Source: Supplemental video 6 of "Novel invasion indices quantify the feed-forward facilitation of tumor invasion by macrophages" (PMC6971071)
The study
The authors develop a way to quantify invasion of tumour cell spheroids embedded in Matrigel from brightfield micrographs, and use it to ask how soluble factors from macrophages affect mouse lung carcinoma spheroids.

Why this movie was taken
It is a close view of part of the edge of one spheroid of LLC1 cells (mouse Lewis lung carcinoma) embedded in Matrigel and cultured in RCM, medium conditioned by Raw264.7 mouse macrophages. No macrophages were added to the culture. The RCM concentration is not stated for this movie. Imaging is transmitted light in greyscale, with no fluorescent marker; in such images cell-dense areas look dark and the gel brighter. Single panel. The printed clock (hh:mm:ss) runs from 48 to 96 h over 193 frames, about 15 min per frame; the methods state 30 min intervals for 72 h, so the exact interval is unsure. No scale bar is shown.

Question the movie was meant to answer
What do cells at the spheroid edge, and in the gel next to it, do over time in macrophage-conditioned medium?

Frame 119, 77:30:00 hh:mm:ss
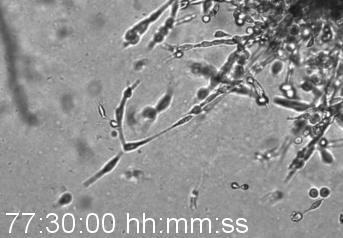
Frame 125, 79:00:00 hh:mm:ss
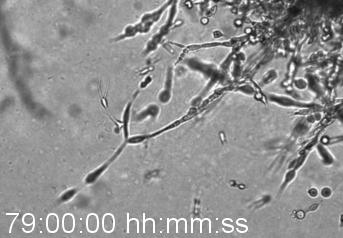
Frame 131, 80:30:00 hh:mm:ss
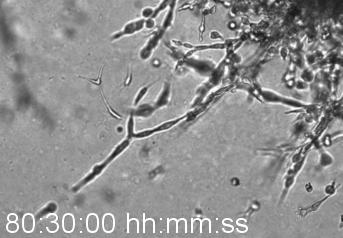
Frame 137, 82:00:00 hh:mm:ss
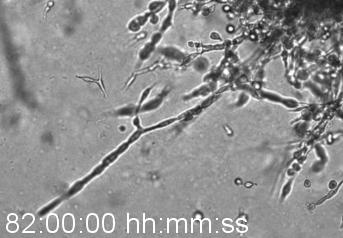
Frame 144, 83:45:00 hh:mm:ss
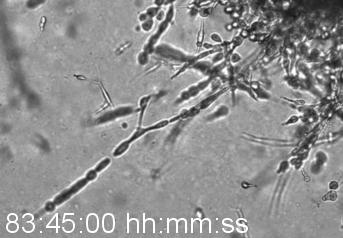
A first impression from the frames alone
The fork migrates toward the spheroid while the tip advances, then reverses: possible zippering and unzipping of strands. Seen: in the sampled frames from about 77:30 to 90:45 the fork moves steadily toward the spheroid, by very roughly a seventh of the field width. Over much of this time the outer tip advances, so the segment beyond the fork lengthens at both ends and the bent path becomes nearly straight. After the loop forms at about 85:30 the two arms meet at a narrow angle. By 93:15-94:30 the fork has moved outward again, as the outer part shortens and thickens. The notes report only the late outward shift. Known: adhering axon bundles can zipper or unzip according to the balance of adhesion and tension. Inference: a similar balance could set branch geometry here, letting side strands merge into one thick strand without new growth. Before 85 h the inward movement could instead be simple tension straightening a bend.

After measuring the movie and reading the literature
A tumour strand's fork slides inward, then back
In one strand of invading tumour cells, the junction where two cell files join moved towards the spheroid, farther than the nearby gel did, and then moved part of the way back out while the outer strand shortened and thickened.

This rests on one fork in one spheroid, and the tests that would prove zippering (3D labels, a cut, adhesion or myosin perturbation) cannot be run on these files.

LLC1 cells in macrophage-conditioned medium leave the spheroid in files. One long strand acquires a side arm and a Y-shaped junction. The first reader saw the junction creep inward and later reverse, and suggested zippering and unzipping.

The movement is real. The fork came 52 px closer to the spheroid between f119 and f172, 15% of the frame width, then moved 24 px outward by f186. Distant gel moved at most a couple of pixels per window, so drift is not the cause.

The interpretation is only partly supported. In f116-130 a gel speck beside the fork moved 13-19 px inward while the fork moved about 14. The inner arm had just re-formed, so pulling by that arm is the simplest reading (inference). In f131-172 the fork moved about 38 px, the speck about 5 and a second marker about 17. The fork thus outran the gel, but by how much depends on the marker. Textures farther out streamed outward, but those nearest the fork hardly moved, and the strand beyond thickened only after f158. Merging of the arms into a shared strand is compatible with this, as is passage of cells through the junction. Brightfield cannot show paired files. One inward step, f143-149, was carriage: texture moved with the fork while the outer strand was broken.

In the reversal neither gel marker moved back, so it is not elastic recoil. The outer strand shortened from about 168 to 136 px and thickened, and the angle between the arms fell from 70 to 42 degrees. The arms had met at 70-80 degrees until then, contrary to the first note. In f178-184 textures moved at the fork's own speed, favouring carriage; in f172-178 they did not, favouring unzipping.

Video 5 shows the same fork, Video 7 has no comparable one and its small tip fork only moved outward, and control medium makes no strands. The source paper says only that cells move in channels and plots areas. Relatives are merging protrusions with inward matrix displacement around breast tumour spheroids, axon zippering, and kidney node retraction, which shares the stalk-shortening, angle-narrowing geometry. What remains new is one tracked, reversible fork in a tumour strand: a new case of a known kind.

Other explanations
Adhesion-tension zippering then unzipping throughout: for, the fork outruns both gel markers in f131-172, the strand thickens after f158, and in f172-178 the fork slides past still texture as the angle falls; against, gel moved with the fork early, texture moved with it in f143-149 and f178-184, and paired files are not resolved. About 15% as sole cause, about 35% as one contributor.
Gel traction for the whole inward run: for, the ball moved inward all through; against, the fork outran both markers after f131. About 10%.
Overlap in depth of separate strands after loop closure: the early fork cell is visibly three-armed (f112-118), but later overlap is not excluded. About 10%.
Cell replacement at the junction (rounding, breaks and rejoining at f137-149 redefine the fork): about 10%.
Whole-gel drift: excluded as main cause by distant patches, about 2%.
Elastic recoil for the reversal: both markers failed to return, about 3%.

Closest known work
PMC13768457 (opened, passages): MDA-MB-231 spheroids; protrusions extend, retract, merge and bifurcate, and matrix landmarks move centripetally. Nearest tumour case. Left as new: position of one fork tracked against gel, with a reversal.
PMC5478281 (opened, passages): axon shafts zipper and unzip, the vertex set by adhesion against tension. Same: a Y vertex moves both ways and bundles thicken. Different: continuous axons on a flat substrate, tested by force and drugs.
PMC4299504 (opened, passages): kidney collecting-duct node retraction; the stalk of a Y shortens, arms lengthen, angle narrows. Same geometry as f172-186. Different: epithelial tubes over days.
PMC11348062 (opened, passages): forward cell flow in invading tumour strands; no fork found in the passages read.
PMC7192581 and PMC6834294 (abstracts only): contractile spheroids deform matrix; contractile cells remodel Matrigel into networks.

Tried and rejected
Whole-frame phase correlation gave 13 px of cumulative vertical shift but is dominated by moving cells; replaced by local patches and markers. Gel patches nearest the fork were nearly all rejected by the contrast filter, so near-fork gel rests on one speck and one ball, which disagree in size. The skeleton search failed in several frames with breaks or rounded cells. Texture matching can lock onto the strand's outline and often returned zero near the fork; means and medians differ, so it is weak evidence either way. Automatic registration of Videos 6 and 7 inside Video 5 failed (correlation about 0.25 or less). A jump when the outer strand broke is not claimed as a natural cut test: fork-cell rounding and reading error cannot be separated from it.

